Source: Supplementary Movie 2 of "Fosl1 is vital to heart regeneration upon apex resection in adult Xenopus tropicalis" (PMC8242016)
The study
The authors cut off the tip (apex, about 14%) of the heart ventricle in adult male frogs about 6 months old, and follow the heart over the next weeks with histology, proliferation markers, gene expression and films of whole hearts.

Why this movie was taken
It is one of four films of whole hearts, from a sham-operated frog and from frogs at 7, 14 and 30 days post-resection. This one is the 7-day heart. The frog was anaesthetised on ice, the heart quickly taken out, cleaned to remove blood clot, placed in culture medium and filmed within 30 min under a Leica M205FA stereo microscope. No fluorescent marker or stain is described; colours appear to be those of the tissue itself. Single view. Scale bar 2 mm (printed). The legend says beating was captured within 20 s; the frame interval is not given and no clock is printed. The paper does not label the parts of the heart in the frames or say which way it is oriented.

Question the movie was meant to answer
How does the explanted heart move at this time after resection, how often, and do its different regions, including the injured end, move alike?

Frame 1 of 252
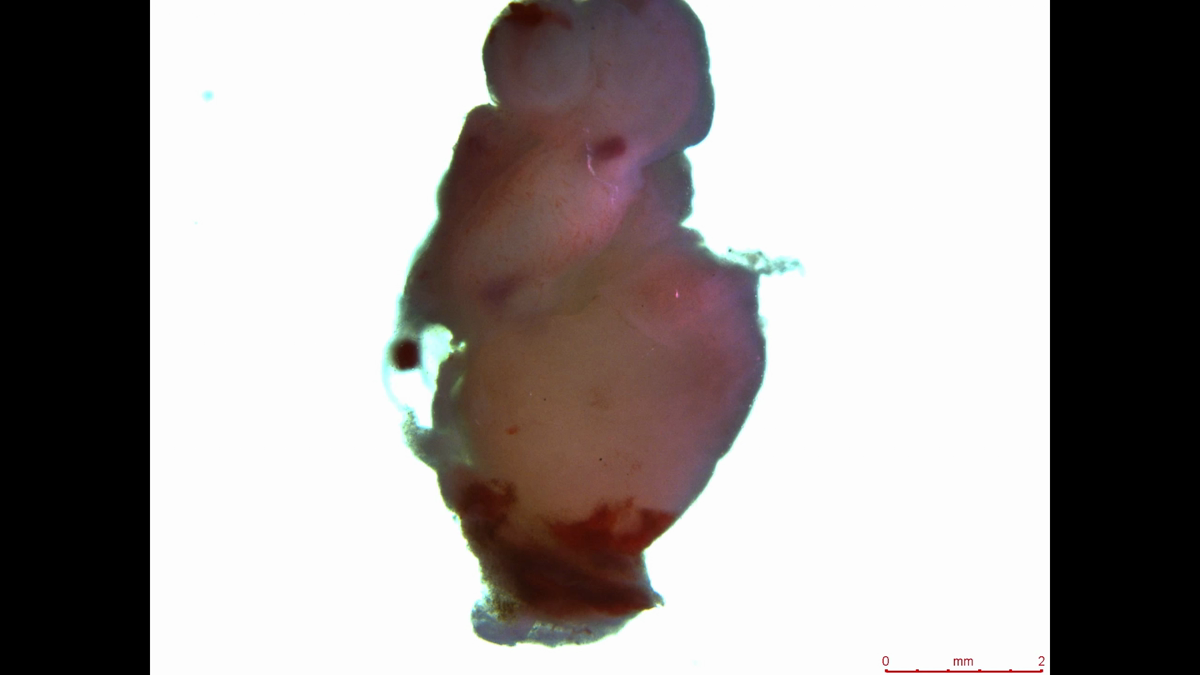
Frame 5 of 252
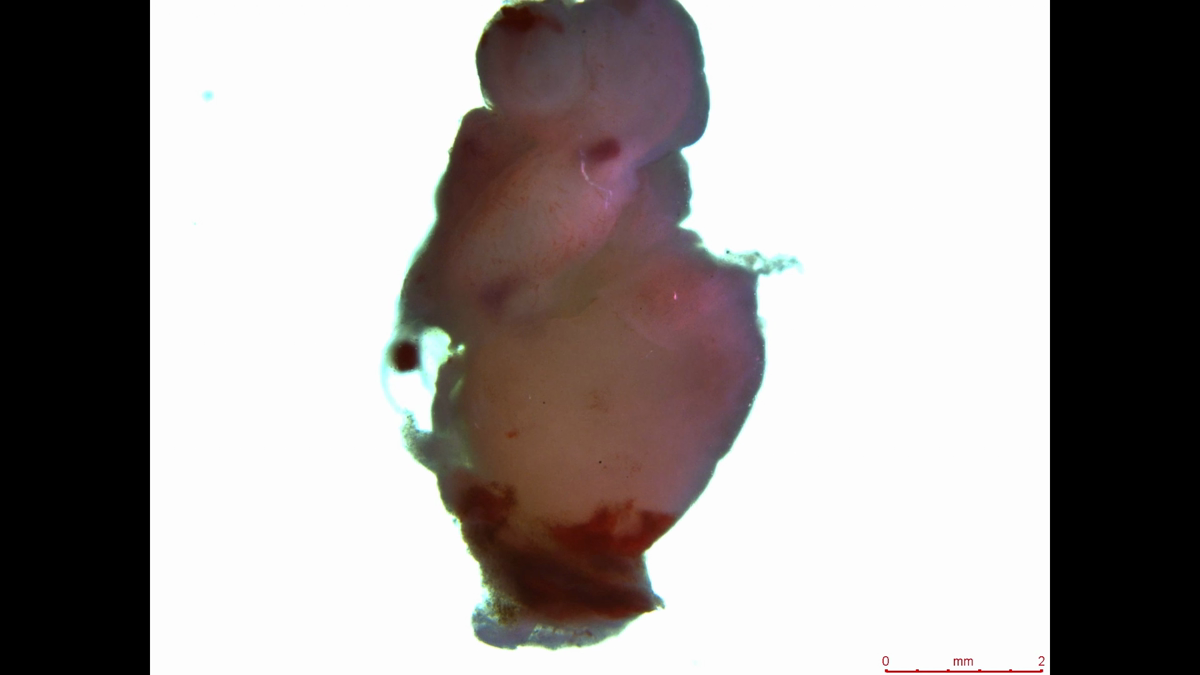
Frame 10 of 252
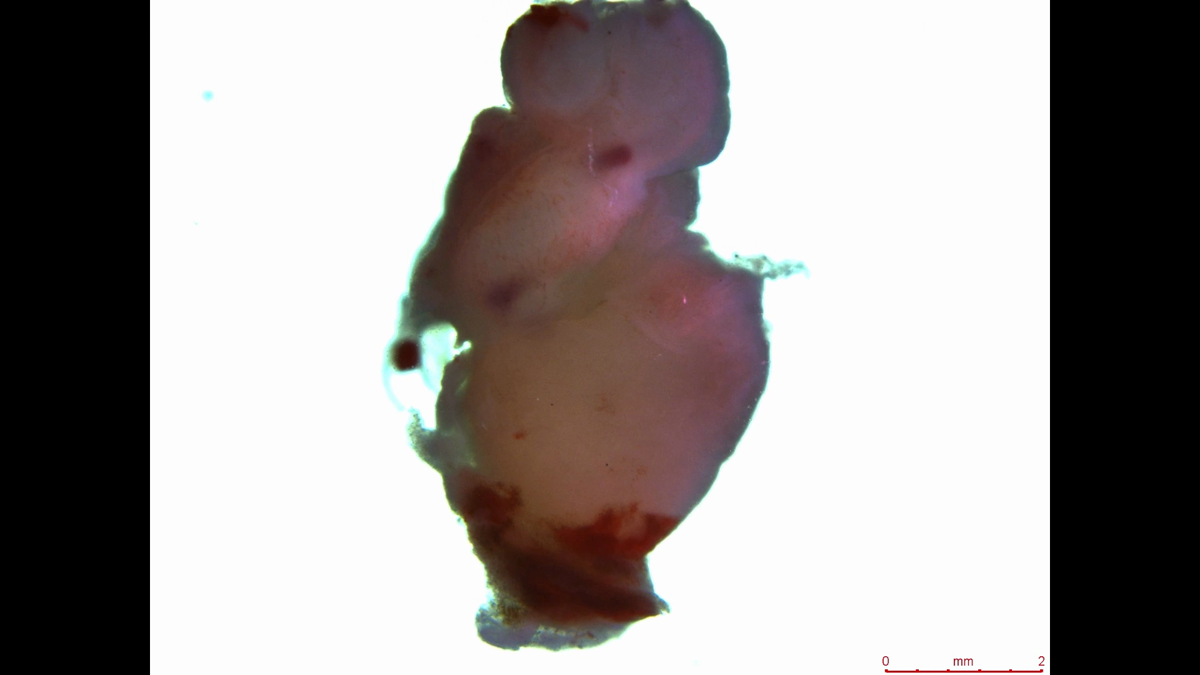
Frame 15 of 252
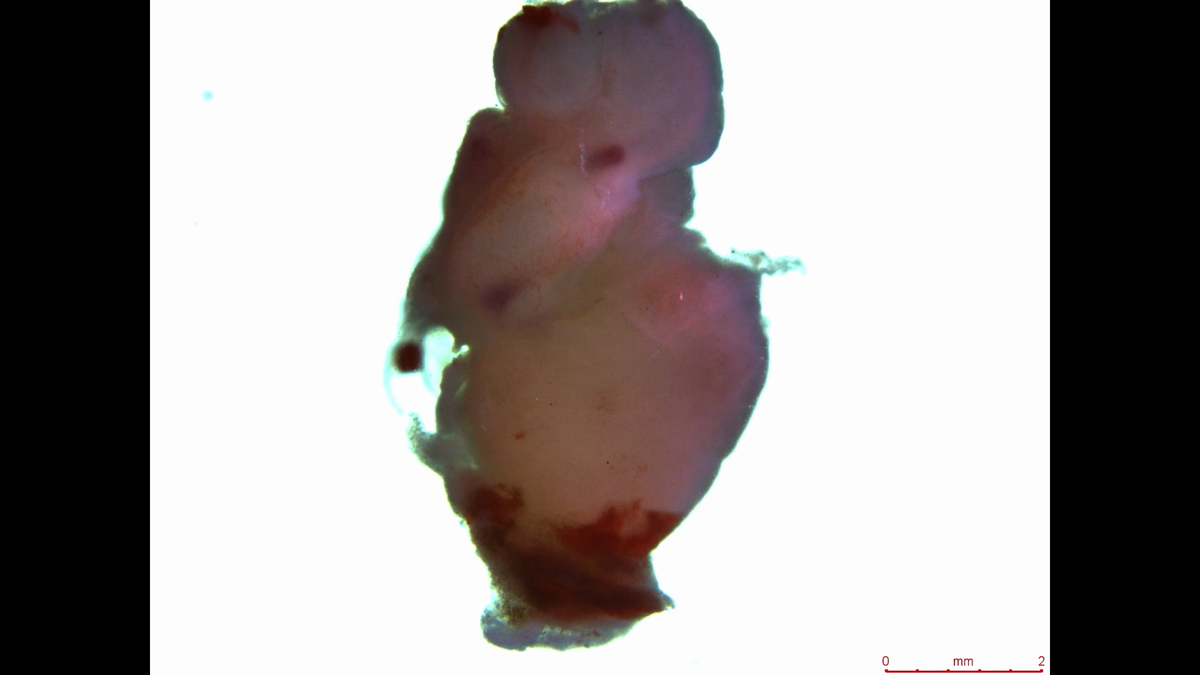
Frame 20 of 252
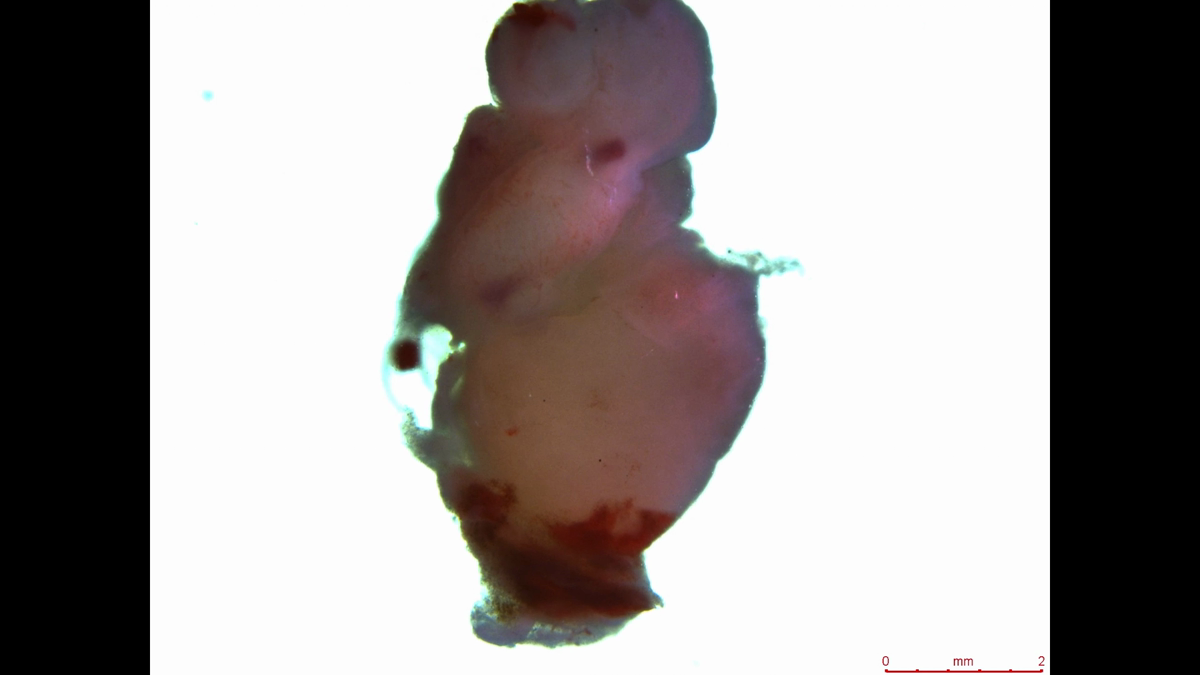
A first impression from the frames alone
Ventricle answers only every second outflow cycle. Frames and notes: the trunk swings about every 19 frames. Wall marks draw together by 2-3% and the wall darkens only near frames 36, 75, 113, 150, 188 and 226. The kymograph shows tall trunk lifts alternating with short ones to the end. Established: a refractory ventricle or block in the atrioventricular canal gives such ratios. Inference: stable 2:1 atrioventricular failure at 7 days. Cooling, explant hypoxia, washout or injury could each cause it, and one heart cannot separate them.

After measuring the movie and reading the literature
Injured heart's ventricle answers every second beat
In one filmed frog heart a week after its tip was cut off, the upper part pulsed 13 times but the main pumping chamber clearly contracted only 6 times, whereas the single hearts in the other three films beat one-to-one; why this heart did so was not tested.

Electrical recording, chamber identification and proof that the atria move first are all needed to call this heart block. The first two cannot come from this film. The third was tried and failed: conus motion starts with or slightly after ventricular motion. What follows is a mechanical rhythm in one heart.

A frog heart normally beats in sequence, atria, ventricle, outflow. In this explant, seven days after the ventricular tip was removed, the parts keep different counts. Working on the 101 unique images, I find the upper part pulsing every 19.2 frames, 13 times in all. Only 6 of the 13 pulses carry a strong ventricular shortening, starting about every 38 frames from frame 36. Conus marks separate in 12 of 12 measured cycles, so the upper part is not merely ringing after ventricular beats.

The evidence in the ventricle is clear but not uniform. Six of 14 mark pairs are dominated by the slow rhythm, four are mixed and four, which hardly move, are not. The central wall darkens with the beat; two other patches do not. In the intervening cycles one pair still shortens by 0.4-0.9%, and slow relaxation could hide a weak contraction in others. At the start of the film two upper pulses pass without a strong beat, suggesting a longer pause, but two of four pairs still move noticeably there, so I treat the pause as tentative.

The same measurement in sham, 14-day and 30-day films, one heart each, gives one-to-one beating: 0 of 3 show a half-rate component above 12% in 16 pairs.

Failure of every second impulse to excite the ventricle is the best explanation, about 68%. Strong-weak alternation or an independently beating outflow tract remain possible. Cause is untested: icing, excision, culture medium and injury are confounded.

The source paper plots beats per 20 s as systolic function, with 7-day hearts at about 10-13.5 (Supplementary Fig. 3b), and mentions no missed ventricular beats in the passages read. If this file is a 20-s clip, its upper part beats 13 times and its ventricle 6, below every plotted point. A count of visible pulses would then overstate this heart's ventricular rate about twofold; whether it is a plotted heart is unknown.

Dropped ventricular beats in isolated frog hearts go back to Luciani in 1873. What is new is one measured case in a resected X. tropicalis explant, and a caution about that readout. Separate chamber counts in all eight 7-day hearts would settle whether it is more.

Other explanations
1. Mechanical alternans (weak ventricular beat on alternate cycles), about 12%. For: 44-6 shortens 0.4-0.9% and the central wall dims 1.5-2% in non-driven cycles; 6-55 and 44-6 move over 60% of their driven range in frames 1-34. Against: 27-13 and 67-14 move little in frames 1-34, and most pairs do not shorten in non-driven cycles (with the relaxation caveat).
2. Conus/outflow beating on its own at twice the ventricular rate, about 12%. For: conus motion begins with or after, not before, the ventricle. Against: both flanks also move every cycle. Not excluded.
3. Complete block with a ventricular escape rhythm near half rate, about 5%. Against: spacing stays within about one image of 38.4 frames, twice the upper period; six beats cannot exclude coincidence, and the opening pause that would argue against it is tentative.
4. Passive swing or ringing of the trunk, about 3%. Against: pair 19-40 pulses as strongly or more strongly in cycles without a strong ventricular beat.
5. Sampling artefact: excluded for the rhythm itself; 7.7 images per cycle, and identically sampled films show no half-rate component.
6. Tilt mistaken for contraction: may contribute to any one pair, and the four flat pairs fit a partly directional or tilted change. Unlikely alone, since pairs in wall and clot plus central darkening share the 38-frame rhythm.

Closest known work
NEAREST, PMC11604727 (opened): reports that Luciani in 1873 showed group beating in the isolated frog heart, and discusses 2:1 block as a standard category. Same: isolated frog heart with dropped ventricular beats. Left as new: only one resected X. tropicalis explant in which this is measured, and the caution it raises for the paper's beat count.
PMC4850402 (opened): adult zebrafish ECG; 2:1 block after KCl in 4 of 8 fish; apex amputation altered heart rate, PR (shortened), QRS and QTc, with no block after amputation in the passages read. Differs: fish, in vivo.
PMC5727962 (opened): X. tropicalis apical resection, beating 'maintained normal' after bleeding; no chamber-resolved rhythm in passages read.
PMC9926761 (opened): X. tropicalis echocardiography after resection; heart rate 46-62/min in unresected animals; no block in passages read.
Not opened, search results only: PMC5344503, PMC5907698, PMC5914060, PMC3439475, PMC13327319.

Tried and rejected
Affine region tracking diverged for top, right ventricle and clot; its lower-ventricle region showed both rhythms (expansion in non-driven cycles, compression in driven ones) and its left-ventricle region was irregular. Dense-flow strain gave implausible 20-50% values and a patchy ventricle without a clean 38-frame map; not used beyond the dominant period. Mark 38 failed in the later film. Four of 14 ventricular pairs and the full silhouette width showed no 38-frame dominance. Two of three wall patches did not darken with the beat. Edge half-widths mix chamber size with swing. Onset ordering gave no atrial lead. Checks ended in errors. Searches found no direct precedent for block in a resected amphibian heart, but were few and title/abstract only.

